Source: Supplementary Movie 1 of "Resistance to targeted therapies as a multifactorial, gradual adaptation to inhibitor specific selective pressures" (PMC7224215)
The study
The authors use NCI-H3122, a patient-derived human ALK-positive non-small-cell lung cancer cell line, to study how tumour cells respond over time to different clinical ALK inhibitors and how drug resistance arises in culture.

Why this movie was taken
To follow one culture over a long drug exposure. NCI-H3122 cells labelled with GFP (green marks the labelled cells) grow in 0.5 µM lorlatinib, an ALK inhibitor. The green signal is overlaid on a grey transmitted-light-type image. A single panel shows a whole round culture area; the printed field is 6.83 x 6.83 mm (46.68 mm²), with a 1.40 mm scale bar. Images were taken at 4x magnification, stated as every 12-24 hours; the file has more distinct frames than that interval would give, so the exact frame spacing is unsure. The printed clock runs from day 0, 0:00 to day 60, 21:00. No untreated control is shown. The round object at the top edge is not identified.

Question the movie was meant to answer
What happens to the number, size and distribution of GFP-labelled cells or cell groups during prolonged exposure to lorlatinib, and when?

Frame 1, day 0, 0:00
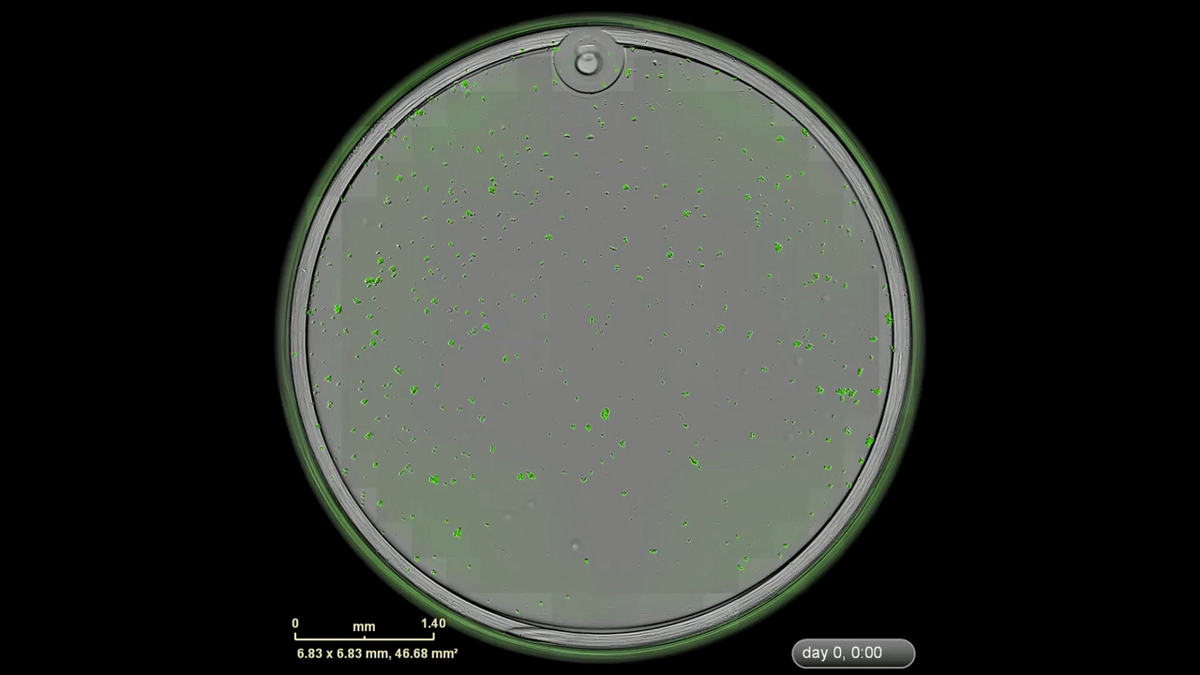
NCI-H3122 lung cancer cells depend on an EML4-ALK fusion, a kinase that, in other work, dimerises without ligand and drives division while suppressing death. In this line, blocking ALK chiefly lowers STAT3 and ERK signalling, cuts survivin and raises pro-apoptotic BIM, with little effect on AKT (PMC3322944). Lorlatinib occupies the kinase's ATP pocket and should silence the same drive. With another ALK inhibitor, H3122 cells mostly collect in G1 and only a few per cent more die over the first days (PMC6906283), and in other ALK-positive lines some cells survive nine days of 1 µM lorlatinib (PMC9879975). The experiment asks which cells persist in 0.5 µM lorlatinib over two months, and whether they rebuild the population. GFP marks the labelled tumour cells; it reports their presence and amount, not ALK activity.

At day 0 the population is sparse: about 240 labelled single cells and small clumps, most no wider than about 50 µm and the longest roughly 200 µm, lie scattered with bare substrate between them. The cells are denser toward the sides of the well than at its centre, probably from uneven settling at seeding. The clumps may be cells plated together or early colonies; one frame cannot distinguish them. A few dim or unlabelled bodies may be weak expressers, dead cells or debris. The diffuse haze near the rim is background, not cells. No drug response can be judged yet, so this frame is the baseline.

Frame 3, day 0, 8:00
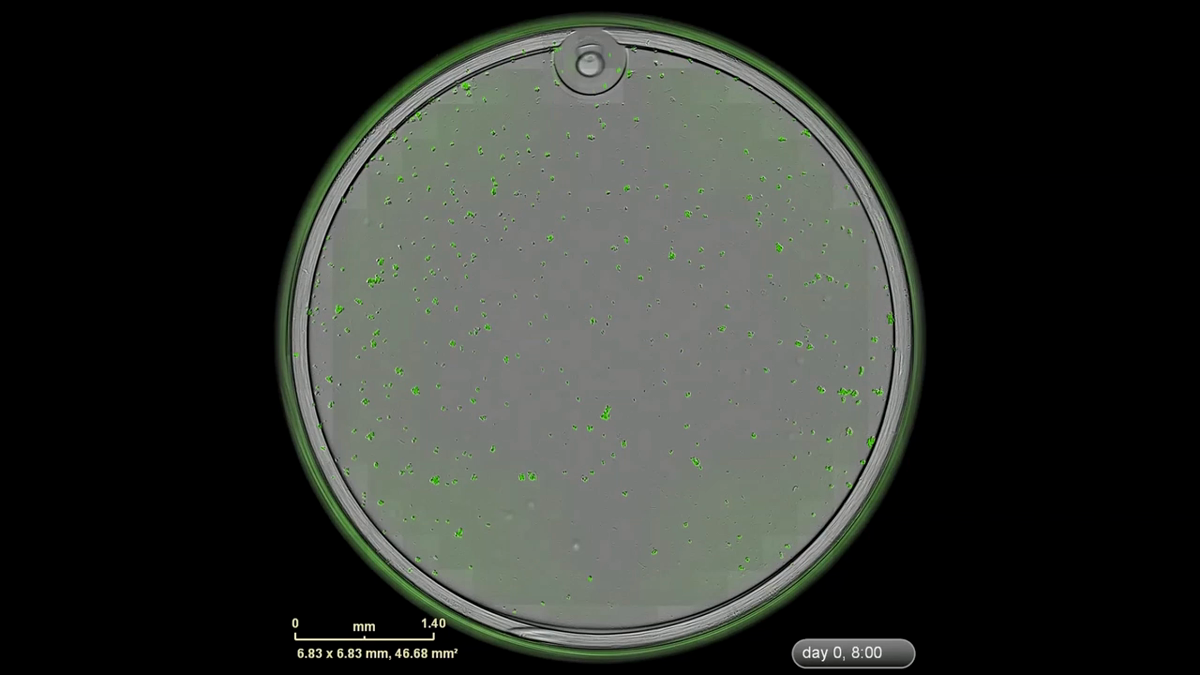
The tumour cells show no clear change in number, clumping or labelling over these eight hours. The same clumps and most of the same single cells can be matched from frame to frame, apart from a small shift of the whole field. Because neighbours keep their spacing, most cells are probably already attached and migrate little, as expected of a fairly cohesive epithelial line. The clumps therefore did not form by cells gathering during this interval, although their earlier origin remains open.

This calm does not mean that the drug is inactive. In other ALK-positive cultures, inhibitors shut down ALK phosphorylation and ERK signalling within hours, whereas G1 arrest and BIM-driven death usually become obvious over one to several days. Eight hours is also short compared with a division cycle, so steady numbers cannot yet show arrest. GFP is usually long-lived, so its persistence marks cells still present but says little about early signalling loss.

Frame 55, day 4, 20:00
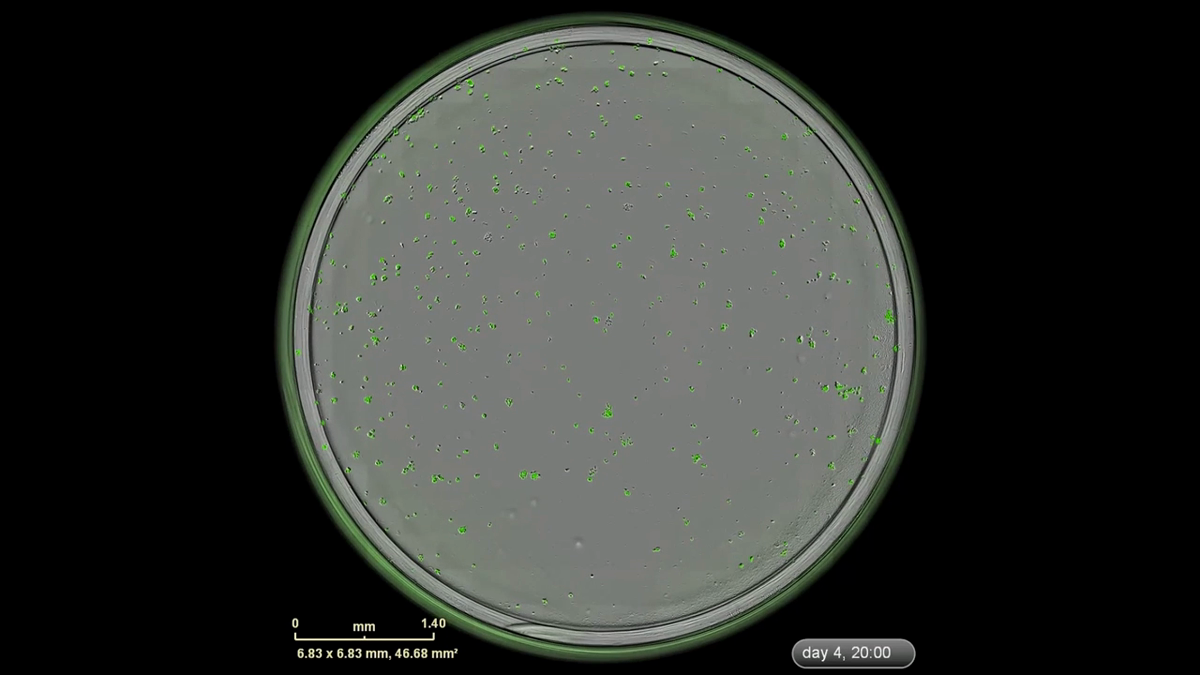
The tumour population has nearly stalled. H3122 cells commonly double in roughly one and a half to two days without drug, so 4.5 days should have produced clearly larger colonies; instead most groups keep their positions and stay small, and several of the brightest clumps become smaller or more broken up. The change is gradual, with no abrupt wave of loss. This fits lorlatinib removing ALK-driven growth signals, probably through G1 arrest with some death, although without an untreated control, slow growth after sparse plating remains possible.

The response is uneven. A few groups, including some near the centre, now show more separate, weakly labelled or unlabelled bodies. These could reflect a division or two before arrest, loosening of a clump, or cells dying and losing GFP. Weaker GFP alone is poor evidence of death, because background fluorescence falls too. Cells newly visible at the top edge were probably hidden by the round object, which is gone by day 1, 20:00, and should not be counted as growth.

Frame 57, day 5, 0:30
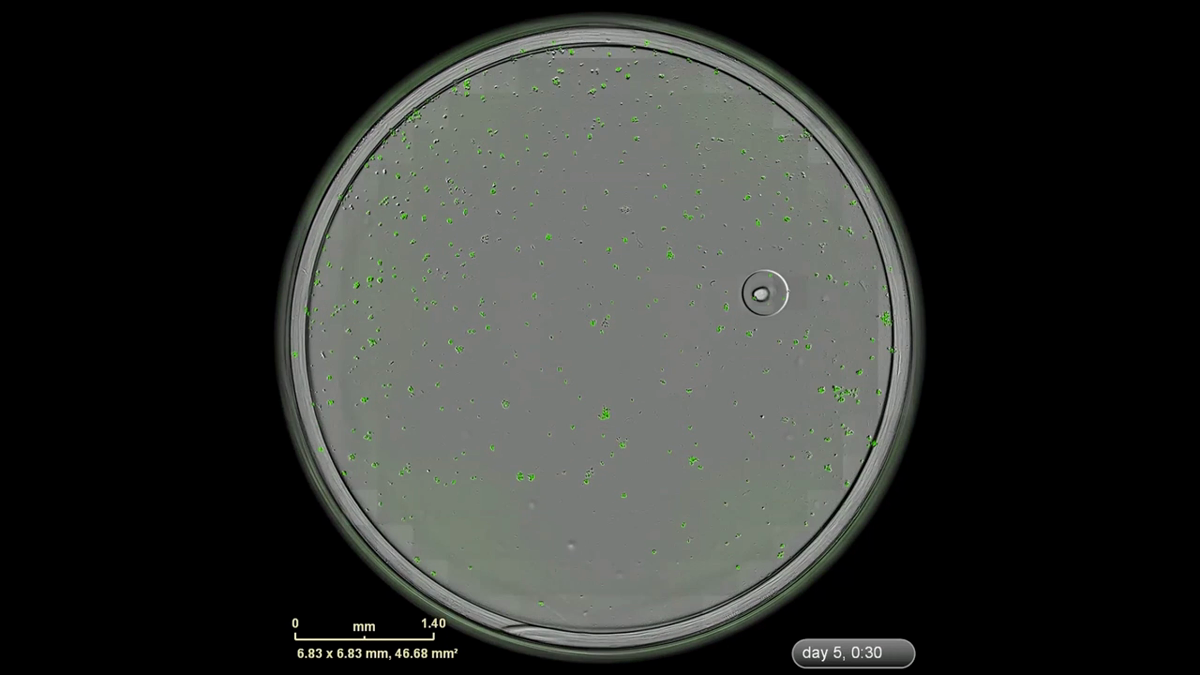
Part of the tumour population comes loose from the substrate in a single step, while most cells hold on. In the lower part of the well, several whole labelled clumps vanish and some neighbouring groups shrink, yet many others, including the large clumps near the centre and right side, keep their places. At the same time, small, mostly unlabelled bodies become more numerous along the upper edge, so some detached cells or fragments probably resettled there.

A loss this sudden and patchy is hard to explain by drug killing alone. The rim fluorescence drops and a bubble-like object appears, so I suspect the medium was exchanged and the flow dislodged weakly attached cells. Dying cells round up and loosen their integrin adhesions, so lorlatinib may have primed some of them to wash away, but living, poorly anchored clumps could go too. This step should therefore not be counted as a death rate. The remaining groups show no clear growth.

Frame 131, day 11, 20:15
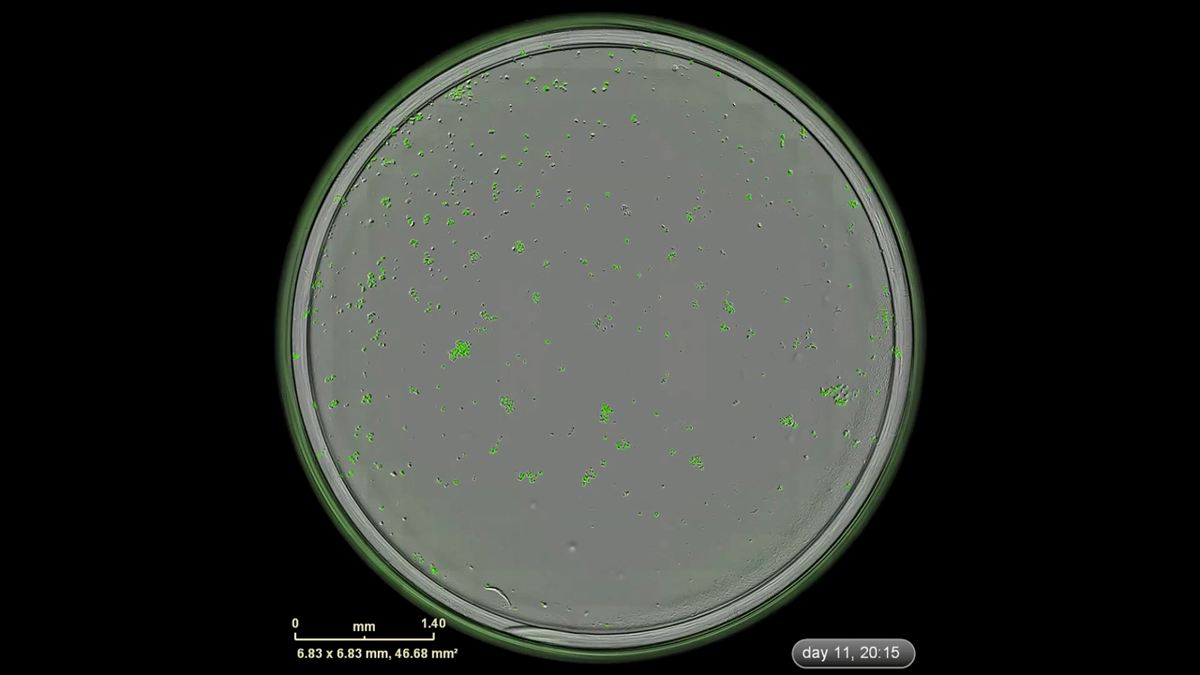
The tumour population is splitting into groups that expand in lorlatinib and many cells that do not. A small cluster left of the well's centre grows steadily in place from about day 7, reaching over 200 µm in length by roughly trebling its area in four and a half days. It is not alone: a loose patch at the upper-left edge becomes almost as large, and groups below the main one, above it and in the lower right gain several-fold from very small beginnings. No stream of neighbours feeds the main colony, so local division, perhaps with some spreading, explains it better than aggregation. The bright group below the centre changes little, and many isolated cells stay single or disappear.

Between day 6, 20:15 and day 7, 0:15, about a quarter of all visible bodies clear, mostly single unlabelled or weakly labelled ones across the middle and upper part of the well, as rim fluorescence dips and two bubbles appear. That is probably another medium exchange, two days after the first, washing away dead or weakly attached cells. The expanding groups stay anchored through it.

The earlier stall was therefore not a uniform, permanent arrest. Growth this early suggests that some cells already tolerated the drug, perhaps through residual ALK signalling or bypass inputs to MAPK or AKT. Whether this advantage is heritable, and whether any resistance mutation is involved, cannot be seen here.

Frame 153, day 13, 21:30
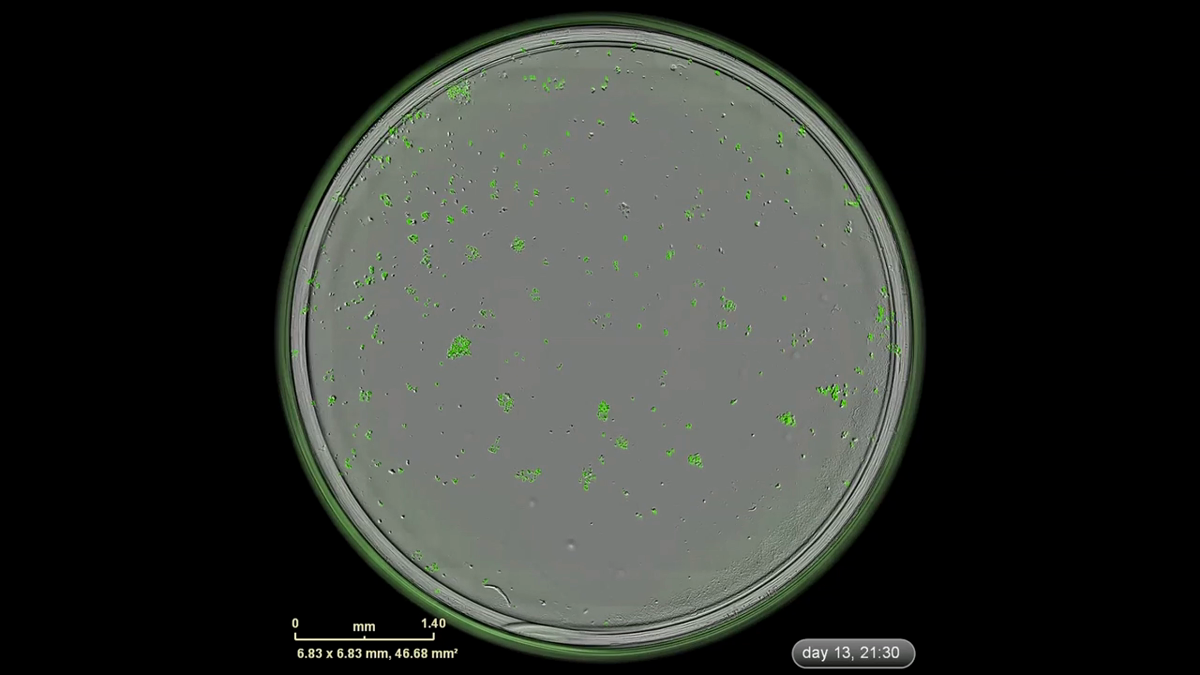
The tumour population keeps separating: a few lorlatinib-tolerant groups slowly add cells while most stay small. The main colony left of centre gains roughly a quarter to a third in area, and the groups below and above it also widen. The upper-left patch, already over 200 µm wide, enlarges only a little, with small gains at its edge. These groups change where they sit without neighbours moving in, so division at a slow rate is the likeliest cause. Many small groups and single cells between them barely change over two days, roughly one drug-free doubling time, consistent with arrest or with births balanced by deaths.

The large group near the right edge rearranges within the first day or so: its lower clump breaks up and its outlying, weakly labelled members dwindle, while most cells remain. Contacts between these cells are evidently weak, though whether death or dispersal removes the outliers cannot be told.

Late in the interval, by day 13, 17:30, GFP looks stronger and denser in nearly every group at once, and the well shifts slightly. Because the change is simultaneous across the well, it reflects focus or display rather than a surge of expression or compaction.

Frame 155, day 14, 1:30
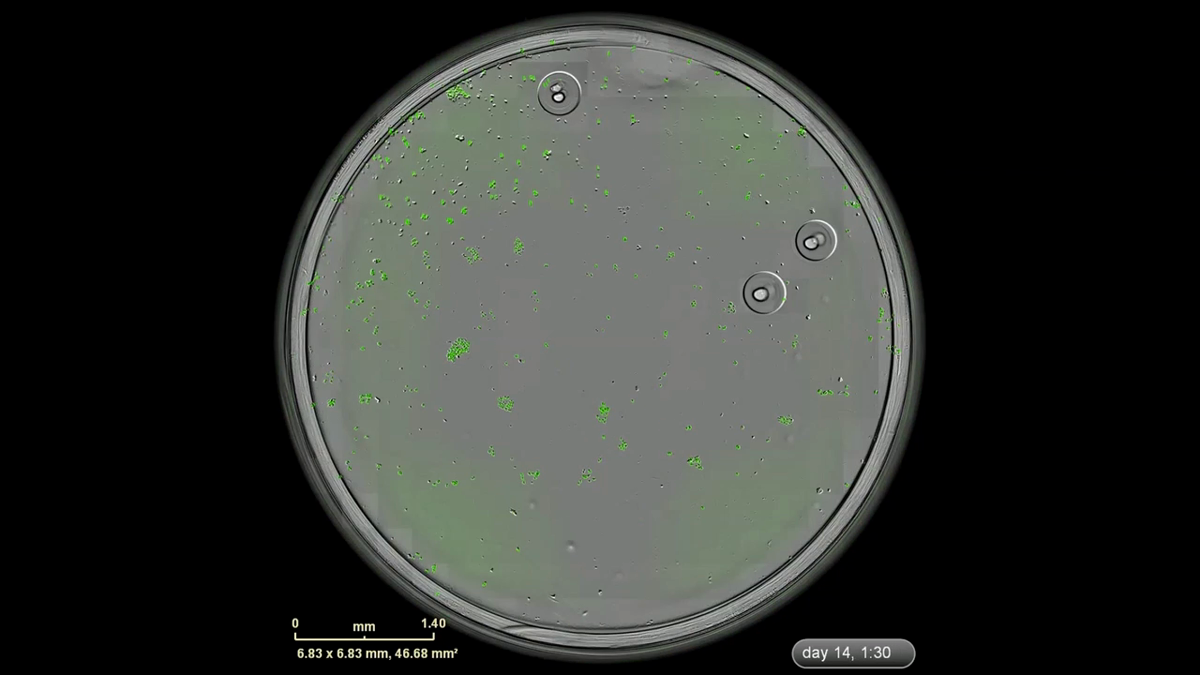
A third washing step, probably a medium exchange, thins and loosens the tumour population within four hours. The rim fluorescence drops sharply and bubbles appear, as at days 5 and 7, which strengthens that earlier reading. The drug-tolerant colonies left of centre stay anchored, including the main one, but their cells now look rounder and more separate. Elsewhere the loss is real: the large loose group near the right edge keeps only a few cells, the small groups in the lower right and lower middle fall to about half their area, and one group in the lower half splits across a gap. Small, mostly unlabelled bodies become more numerous at the upper left, so some dislodged cells or debris probably settled there.

Such rapid, widespread rounding suggests that cells contracted and loosened their contacts under flow, cooling or a brief change in calcium or serum. Changed optics in the fresh medium could exaggerate it. Renewed drug could add stress, but four hours is too short to attribute the loss to killing. The right-edge group had already been rearranging, so weak cohesion probably made it easy to wash away. Whether the remaining cells respread will show if the rounding is reversible.

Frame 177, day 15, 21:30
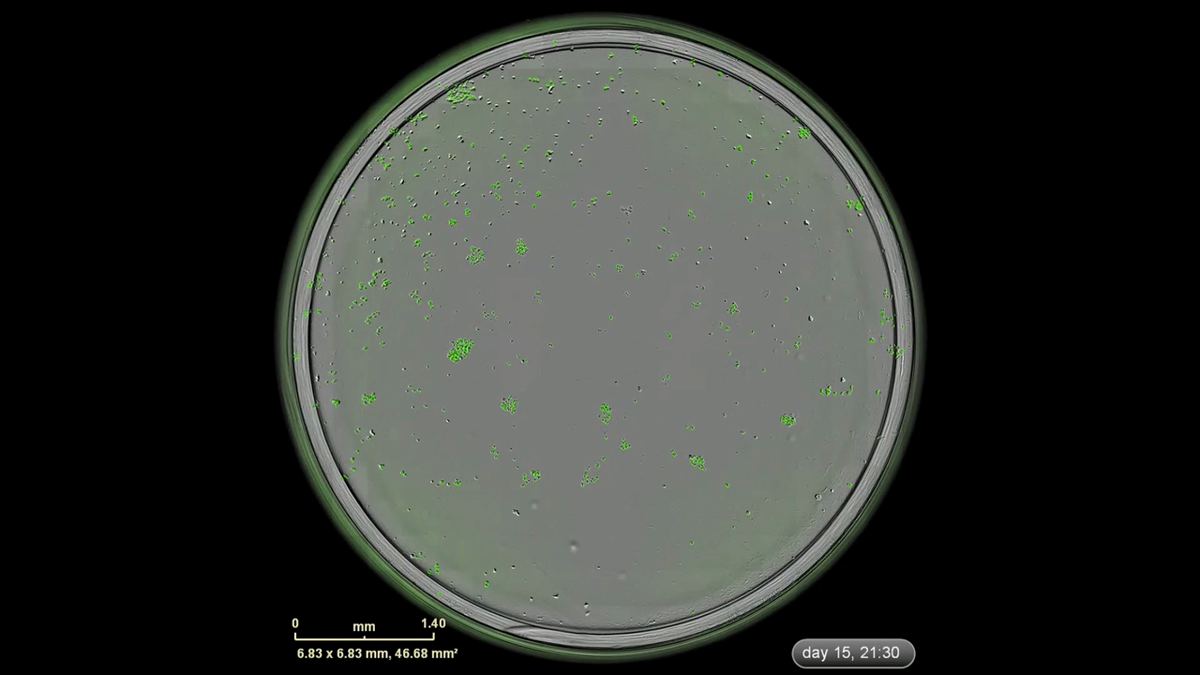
The tumour population survives the presumed medium exchange largely intact, and the anchored colonies resume slow expansion in lorlatinib. The main colony left of centre broadens modestly to about 250 µm, while the upper-left edge group spreads into a wider, looser patch. Because both change gradually and no neighbours stream in, cells re-spreading after the disturbance, with perhaps some division, fit best; two days is too short to separate the two by area alone. This suggests that the earlier rounding was at least partly reversible rather than a commitment to death.

The small bodies that appeared at the upper left mostly stay put without founding visible colonies. Some are probably reattached but arrested cells, others dead cells or debris. Several small groups there show weaker GFP, but the local background falls too, so this is not clear evidence of killing. No second wave of detachment follows, which supports a brief mechanical or handling effect at day 14 over fresh drug-driven loss.

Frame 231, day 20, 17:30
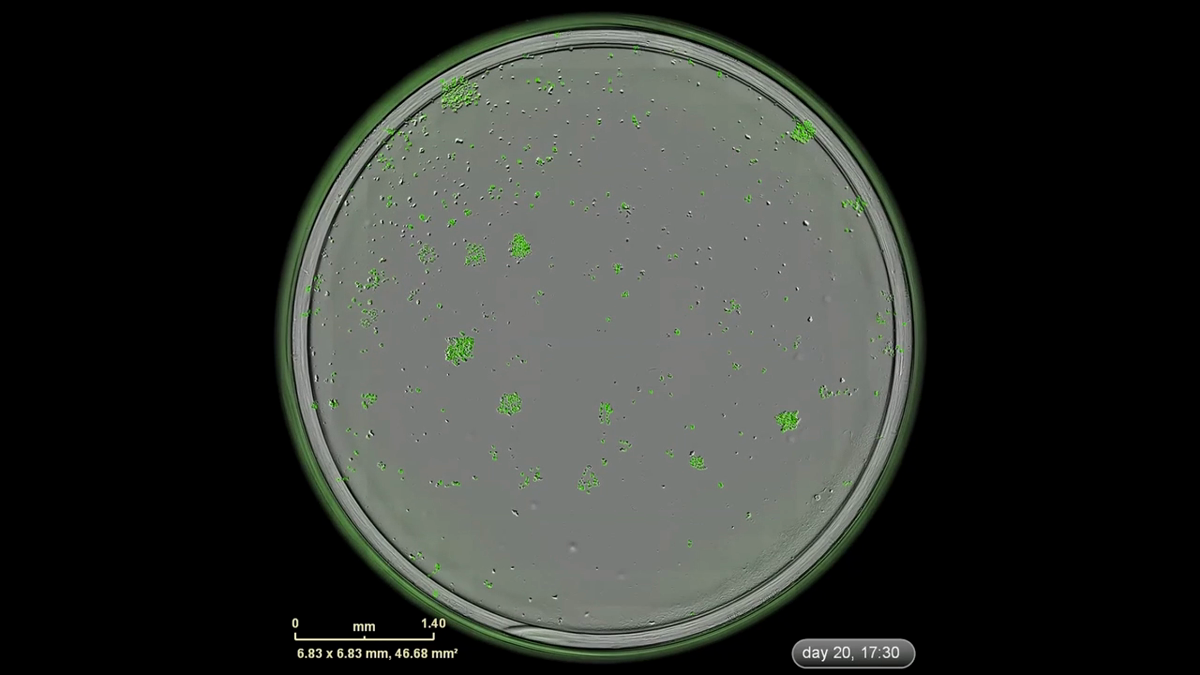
Several separate tumour colonies now expand in lorlatinib, so drug-tolerant growth no longer rests on one dominant cluster. The compact colony above and right of the main one roughly triples its area, to 220-250 µm across; colonies at the upper-right edge, in the lower right and in the lower middle roughly triple as well, the one below the main colony doubles, and the upper-left patch widens again. Growth is gradual, in place and without neighbours moving in, which now favours division over re-spreading. If area tracks cell number, the fastest colonies double in about three days, slower than is usual without drug. The main colony gains about two-thirds, though denser packing could hide new cells.

Other groups and most single cells barely change, consistent with arrest or balanced births and deaths. Such unequal behaviour under shared drug suggests cell-intrinsic differences, perhaps in bypass signalling or residual ALK activity, although local crowding may contribute.

Two weakly labelled clusters left of the fast colony also grow, the outer one into a rosette, so some dim cells are viable low expressers, not debris, and GFP area underestimates survival.

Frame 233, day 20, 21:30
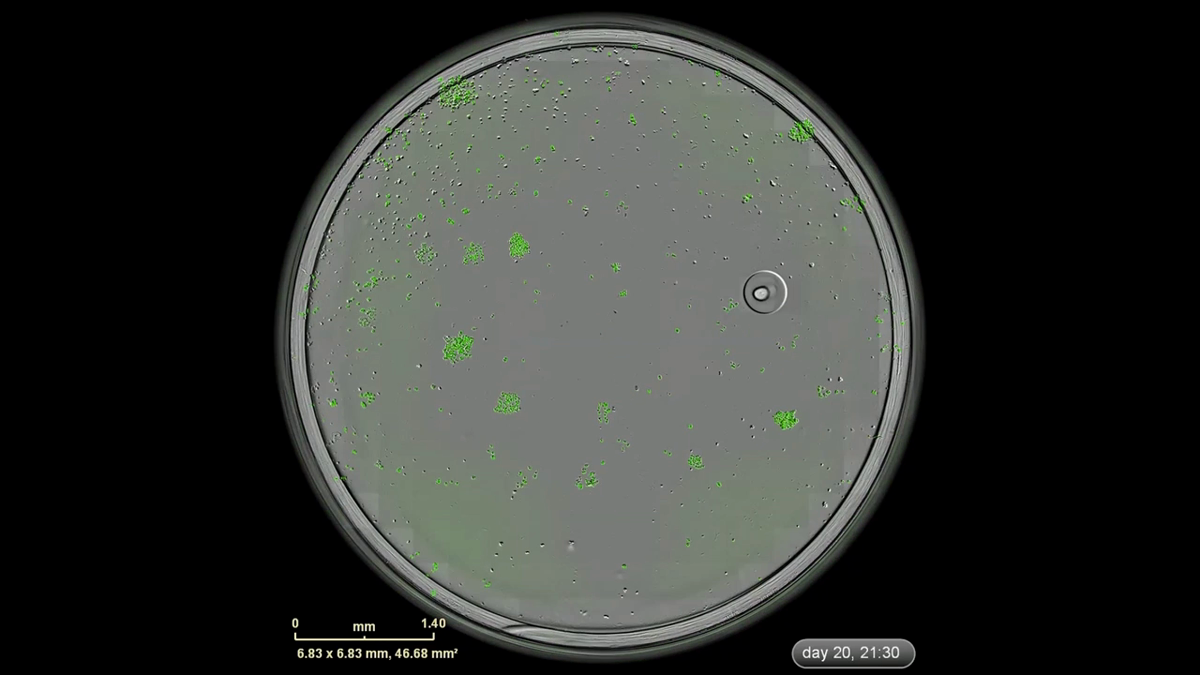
The established tumour colonies stay anchored through a fourth abrupt disturbance, while loosely attached cells and debris are redistributed within four hours. Rim fluorescence falls and a bubble appears, as at days 5, 7 and 14, so another medium exchange is the likeliest cause, and the last two intervals suggest a weekly schedule; the new diffuse haze low in the well is background, not GFP-labelled cells. The main colony, the fast colony above it and the lower-right colony keep their positions and their full area, with only slight loosening at some edges. Smaller groups lose or rearrange members, and small, mostly unlabelled bodies thin out in the middle and become more numerous along the upper edge.

This contrast suggests that the expanding colonies hold the substrate and each other well, probably through integrin and cadherin contacts, whereas many scattered bodies are dying, dead or weakly attached. Four hours is too short for division to explain the new bodies. Some relocated cells may be alive, so later small colonies near the upper edge could be transplanted rather than newly drug-tolerant.

